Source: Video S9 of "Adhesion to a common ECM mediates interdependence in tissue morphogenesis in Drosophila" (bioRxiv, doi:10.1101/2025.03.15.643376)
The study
The authors film living Drosophila embryos during dorsal closure, when the two lateral epidermal sheets stretch to meet at the dorsal midline. They ask how this relates to the movement and shape of the tracheal dorsal trunks, the main tubes of the respiratory system, from which dorsal branches grow towards the dorsal midline.

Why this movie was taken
It compares a control embryo (left) with a kay1 mutant (right). kay codes for Fos, in the JNK signalling pathway; mutations in this pathway are known to disturb dorsal closure. Cyan: E-Cadherin::GFP (DE-Cad::GFP on the title card), used to follow the epidermis. Red: membrane reporter CD4::mIFP driven by btl-gal4, marking the tracheal system. Frames are maximum intensity projections, apparently from confocal stacks. The movie opens with a title card. Each panel has its own clock in minutes, and the two need not show the same time; the frame interval is not stated. Scale bars 25 µm.

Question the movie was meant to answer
How do the epidermis and the tracheal trunks move, and what shape do the trunks have over time, in each genotype?

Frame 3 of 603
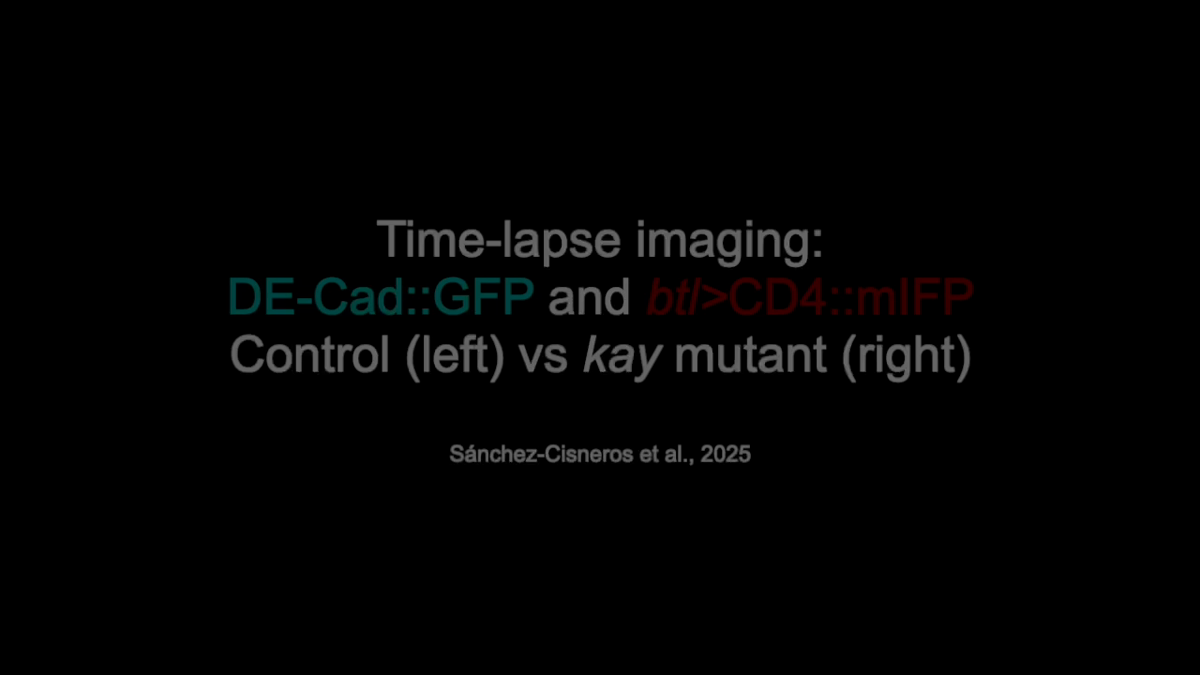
The dorsal side of a Drosophila embryo in mid-embryogenesis is a gap covered by the amnioserosa, a thin extraembryonic epithelium. From other work, dorsal closure seals it: amnioserosa cells contract and leave the surface, while the flanking epidermal cells elongate dorsally. JNK signalling in the leading-edge row acts through Fos, encoded by kay, to switch on genes such as the BMP ligand dpp and to support the actin cable and the stretching of the flank. E-Cadherin::GFP, at the adherens junctions, should outline these cells.

Beneath the epidermis, tracheal cells fuse segment by segment into two dorsal trunks, and FGF (Branchless) acting on the Breathless receptor guides dorsal branches toward the midline. The btl-driven membrane reporter should show these tubes. Dpp also patterns the dorsal branches, so a kay defect could reach the trachea by signalling as well as by mechanics.

The comparison asks whether the trunks' movement and shape depend on epidermal advance: if the tissues are coupled, weakening closure should alter the trunks' displacement or curvature. This frame holds only the title card, naming control and kay mutant, so neither embryo's stage nor its state can be judged yet.

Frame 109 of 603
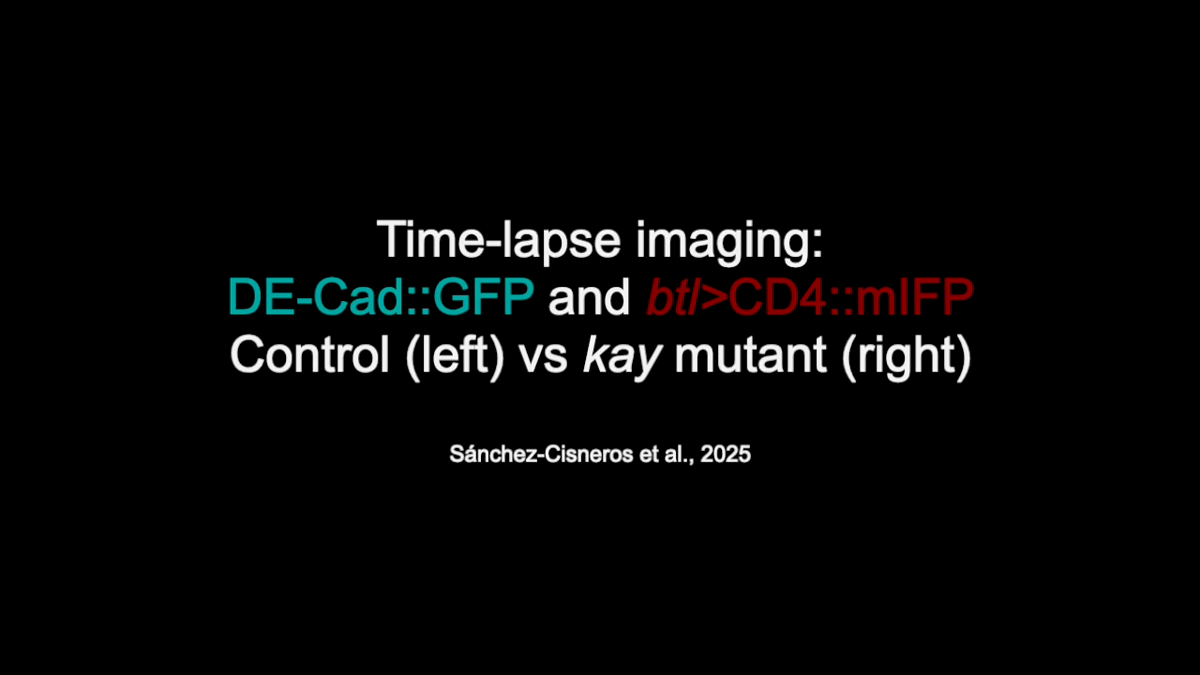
Neither embryo has come into view yet: the title card is still showing, so this interval says nothing about the epidermis, the amnioserosa or the tracheal trunks, and no developmental time has passed that we can measure.

One point is worth settling before the tissue appears. The two reporters mark different populations, and only the tracheal one is restricted by its driver. E-Cadherin::GFP should label junctions in every epithelium it is expressed in, including amnioserosa and trachea, so in a projection the epidermal front will have to be recognised by cell shape and position. The kay mutant lacks normal Fos function throughout the embryo, not just in the leading edge, so a change in its trunks could come from lost epidermal pull, from altered Dpp signalling, or from a need for Fos within tracheal cells. Timing and location of any trunk defect relative to the epidermal front will help to weigh these.

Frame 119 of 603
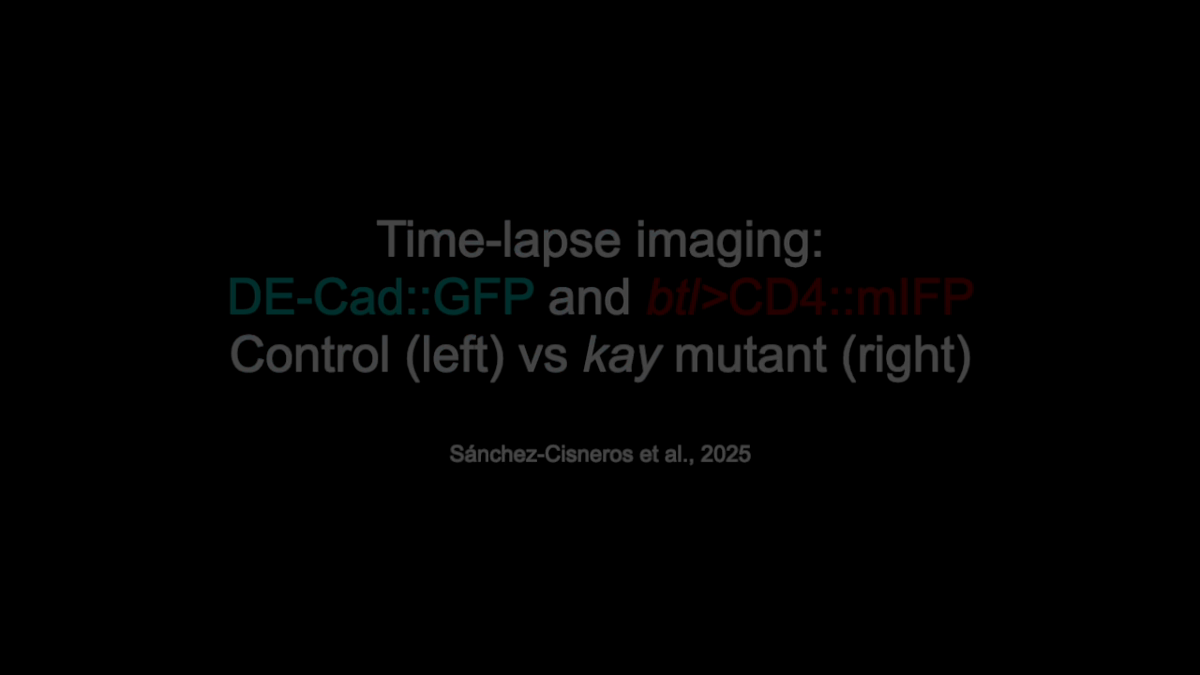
Neither embryo is visible yet. Only the title card is fading out, so the dimming of the marker names reports nothing about E-Cadherin or the btl-driven membrane reporter, and no developmental time can be counted.

When the tissue appears, the first thing to establish is whether the two embryos start at a comparable stage. The width of the amnioserosa and the continuity of the fused dorsal trunks would serve as internal markers in the control, but in the kay mutant a wide dorsal gap could mean either an earlier stage or failing closure, so trunk fusion and dorsal branch extension may be the safer guide, with the caution that altered Dpp signalling could affect the branches too. Since each panel keeps its own clock, rates of trunk movement should be compared by those clocks rather than by simultaneous appearance.

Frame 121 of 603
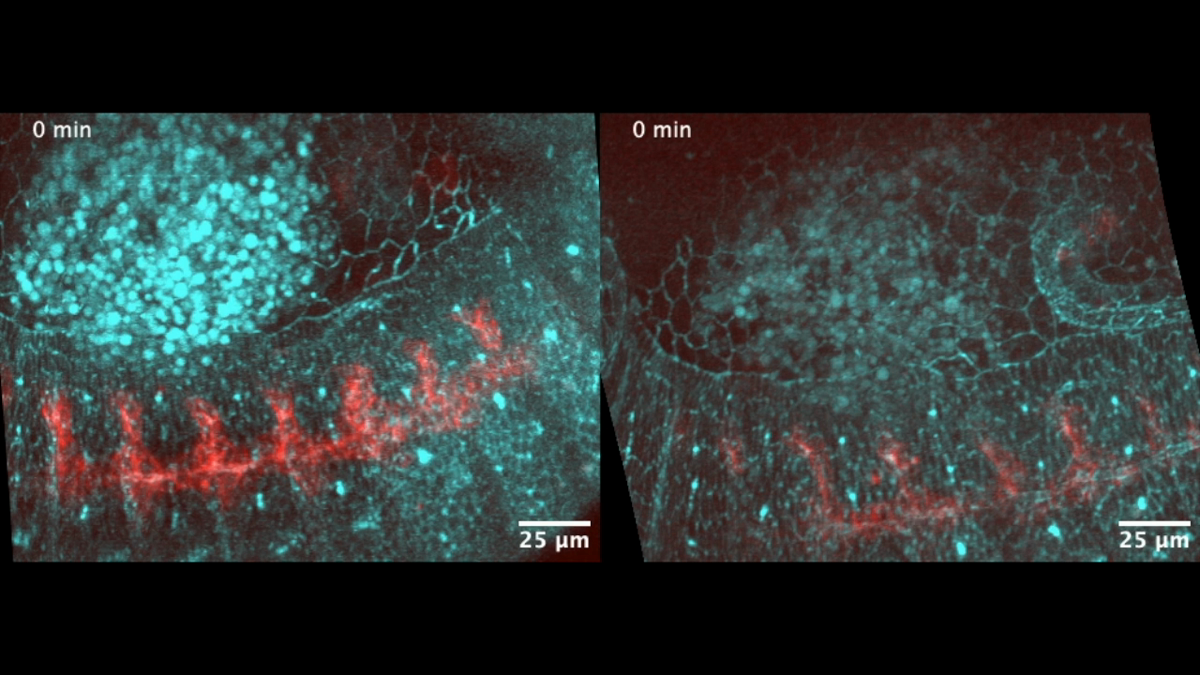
Both embryos are in early dorsal closure, with the dorsal gap still wide and covered by amnioserosa, whose large polygonal cells E-Cadherin::GFP outlines beyond the epidermal edge. The dense globules beneath are almost certainly autofluorescent yolk, not cadherin. Epidermal cells behind the front already look narrow and dorsoventrally elongated in both genotypes, so early stretching is not obviously absent in the kay mutant.

In the control, tracheal cells have joined into a largely continuous dorsal trunk, with stubby dorsal branches at segmental intervals that stop well short of the epidermal front. The mutant has a similar trunk and branches, so the gross pattern has formed without normal Fos; its weaker reporter signal makes apparent gaps poor evidence of failed fusion. The trunk lies roughly 40–50 µm from the front in each, making this a reasonable shared baseline, although the embryos are tilted differently. Both clocks read zero, so no movement can be judged yet.

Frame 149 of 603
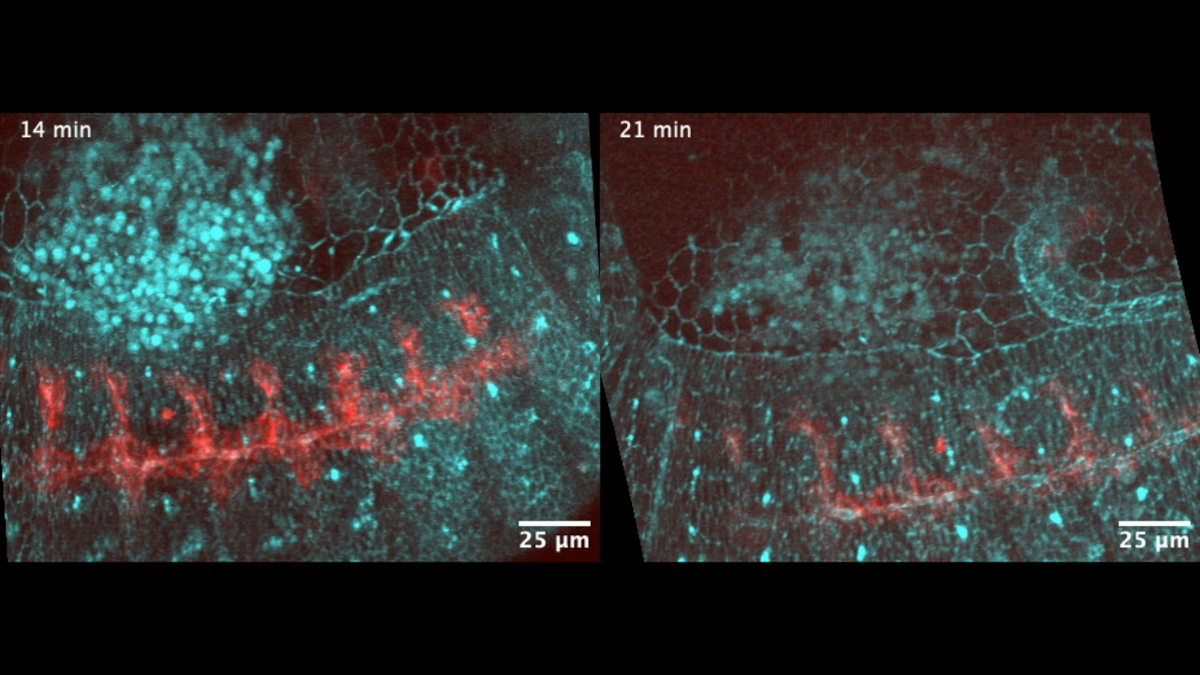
The epidermis is closing over the amnioserosa in both embryos, faster in the control. Its leading edge advances roughly 10 µm in 14 min, while the mutant's moves perhaps 5–8 µm in 21 min. Front cells in the kay mutant are therefore still moving dorsally; amnioserosa contraction, which does not rely on leading-edge Fos alone, may contribute, though small shifts of the whole embryo limit these estimates.

The control trunk also shifts dorsally, by only about 4 µm, so the epidermis outpaces it and the tissue between them lengthens. Its dorsal branch tips rise further than the trunk, suggesting modest branch extension. The mutant trunk moves about 5 µm, keeping a more nearly constant distance from its front. Early trunk displacement thus does not yet clearly separate the genotypes.

In both, a thin, sharper line now marks the trunk, probably apical membrane gathering around a forming lumen, although a change in focus could contribute. The control trunk keeps its gentle curve, with no new bends in either embryo.

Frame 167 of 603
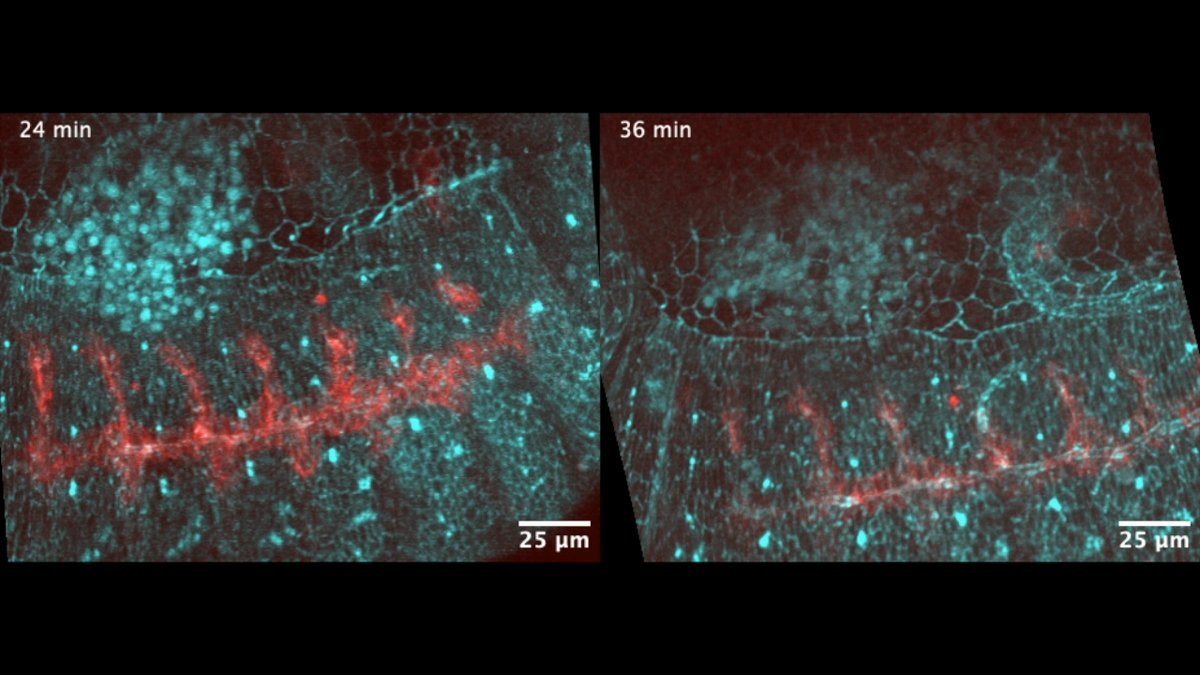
Dorsal closure continues in both embryos, and the trunks are now clearly travelling dorsally with it. In the control, the epidermal front advances very roughly 6–9 µm in 10 min, and the trunk follows by about 5 µm, faster than in the first interval. In the kay mutant, the front covers some 6 µm and the trunk 4–6 µm, but over 15 min. By their own clocks, both mutant tissues are therefore slower, as coupling would predict; slower development or slight whole-embryo movement could contribute.

The dorsal branches lengthen because their tips rise more than the trunks, by about 6–9 µm in the control and 5–7 µm in the mutant. The epidermis lying over the tips moves by nearly the same amount in each embryo. Tip migration under FGF guidance is known from other work to pull dorsal branches out (PMC7729023), but tips carried along by the stretching flank would look the same here, so this movement does not show that the tips are crawling.

The mutant's leading edge remains fairly even and its epidermis attached to the amnioserosa. Neither trunk has buckled; each keeps its smooth curve.

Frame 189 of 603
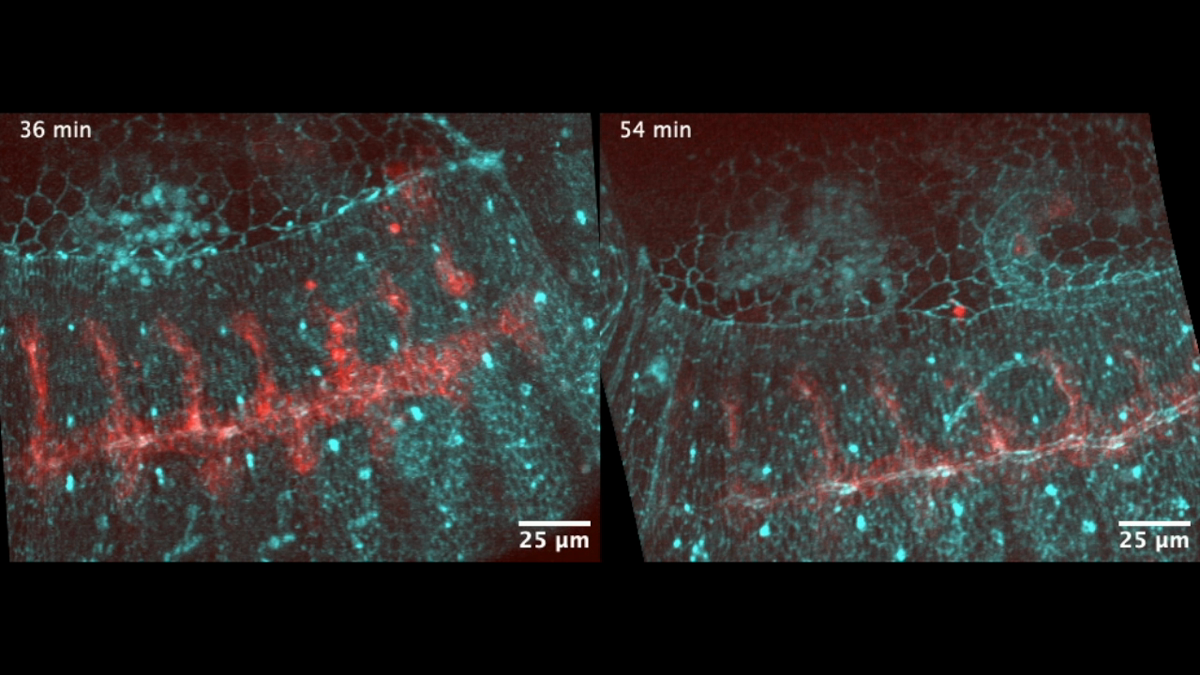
Closure continues and, in the control, the opposing epidermal edge is now in view: the two edges meet at one corner of the dorsal gap, where zipping can start. The control front advances about 6–8 µm in 12 min, but the trunk only 3–4 µm, so the intervening flank lengthens again, fitting cell stretching rather than sliding of the whole sheet. In the kay mutant, the front rises about 6–7 µm and the trunk about 5 µm in 18 min, so their separation grows only slightly. Reduced flank stretching would explain this, but tissue ventral to the trunk shifts by a similar amount, so part may be whole-embryo movement.

Control branch tips outpace their trunk by a few micrometres and the mutant's by about one, but in both embryos the tips keep level with the epidermis above them.

The mutant trunk shows clearer paired E-Cadherin lines, probably junctions flanking a lumen, so tube maturation proceeds without normal Fos. Both trunks remain smoothly curved. Control yolk occupies less of the projection, probably withdrawing inward, although a focal shift could contribute.

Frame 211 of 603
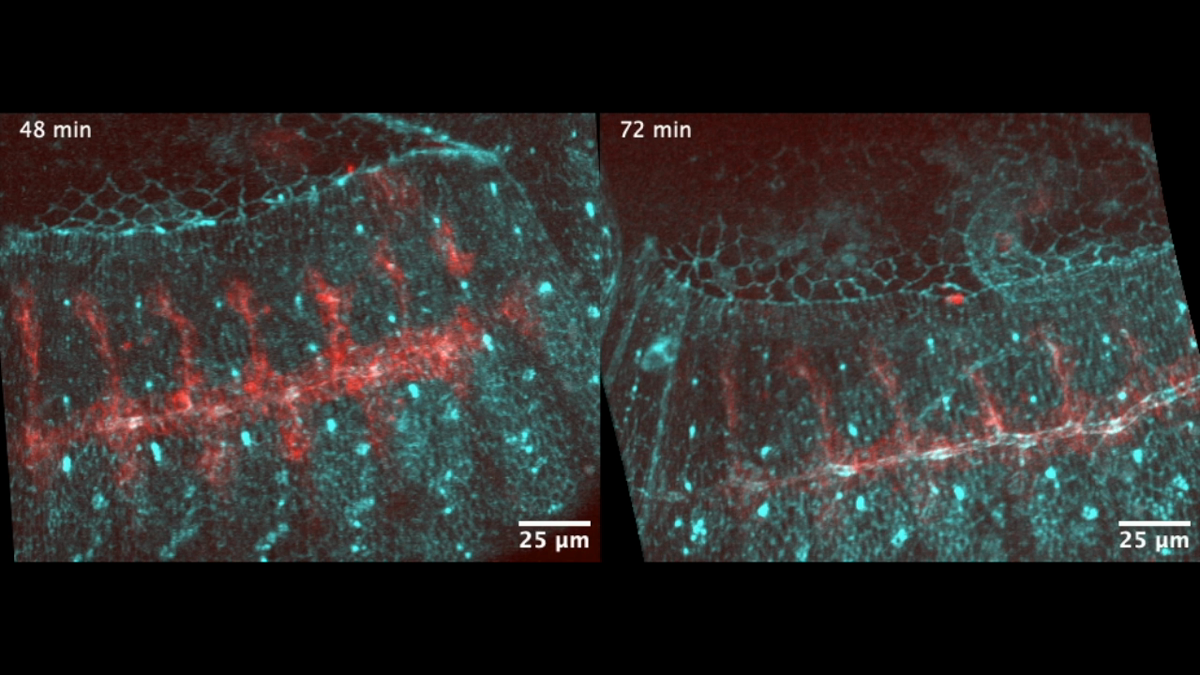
The trunks keep following the closing epidermis in both embryos, faster in the control. Its front advances about 9 µm in 12 min and its trunk 6–7 µm; in the kay mutant they move about 7–8 and 6 µm, but over 18 min. The flank therefore lengthens slightly in both. Epidermal spots near each trunk rise roughly with it, as expected if the tissues are coupled, though whole-embryo drift would look similar. At the corner of the control gap, the two epidermal edges now run together as a short E-Cadherin-rich seam, so zipping has begun; no corner is in view in the mutant.

Control dorsal branches now have thinner stalks below broad tips, probably because tip cells pull while stalk cells rearrange from side by side to end to end, as known from other work (PMC7729023). The round reporter-positive bodies that wander between these branches, some reaching the leading edge, are probably hemocytes, not tracheal tips.

The control trunk's E-Cadherin line becomes more continuous, suggesting that its junctions are maturing as in the mutant. Neither trunk has buckled, although the mutant's has a shallow bend near one end.

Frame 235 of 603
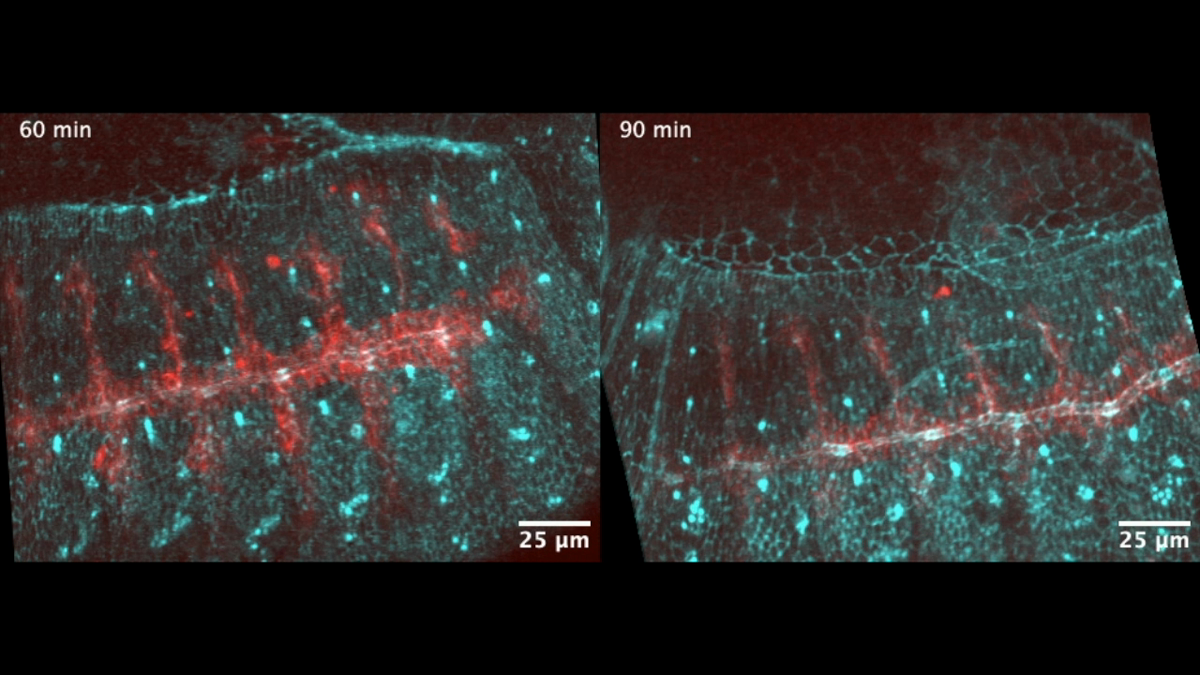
The control embryo is now zipping its dorsal gap shut quickly: the point where the opposing epidermal edges meet has travelled a few tens of micrometres along the seam in 12 min. From other work, leading-edge protrusions draw the two sheets together there. The kay mutant shows no such seam in view, but its front stays attached to the amnioserosa, whose bordering cells look smaller and flatter, fitting continued contraction.

The control front rises about 6–9 µm and the trunk 6–8 µm, so the trunk nearly keeps pace. Deep clusters farther ventrally rise only about 4 µm, which argues that whole-embryo drift is not the entire explanation. In the mutant, the front advances about 8–9 µm and the trunk 6–8 µm over 18 min, but spots ventral to the trunk rise about as far, so rolling of the embryo may add to what looks like joint movement there.

Dorsal branches lengthen slightly in the control; the mutant's tips only keep level with the epidermis above them. The control trunk now shows paired E-Cadherin lines along much of its length, fitting lumen maturation. Neither trunk has buckled; the mutant's shallow bend near one end has not clearly deepened.

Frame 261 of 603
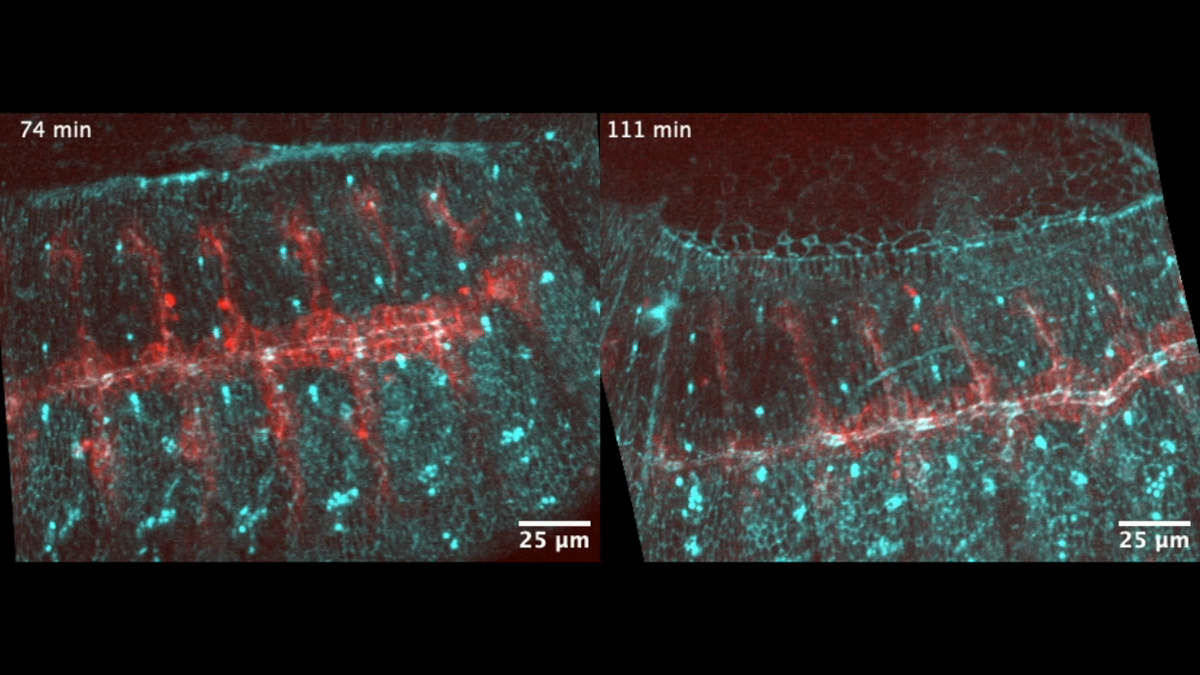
The control gap is zipping shut: the point where the two epidermal edges meet travels roughly 30 µm along the seam in 14 min. Beneath the still-open stretch, the front rises about 5–8 µm and the trunk 7–12 µm, but where the edges have already met, the trunk rises only about 3–4 µm, which leaves it straighter. Epidermal spots on both sides of the trunk show the same gradient, rising about 9–10 µm at the open end and about 2 µm at the sealed end. The trunk thus moves with the flank around it, as local coupling predicts, but because tissue ventral to it moves just as far, tilting or rolling of the embryo could produce part of this pattern.

In the kay mutant, the front advances about 6 µm and the trunk about 4–5 µm over 21 min, and the far edge of its opening now comes into view. Its trunk bend near one end gradually sharpens into a small step, so it is now probably a real shape change, perhaps from uneven pull or from tube elongation within a constrained space.

In the control, two reporter-positive bodies meet between branches, separate, and end beside neighbouring branches. Such roaming fits hemocytes, perhaps carrying engulfed tracheal membrane, though no hemocyte marker is present.

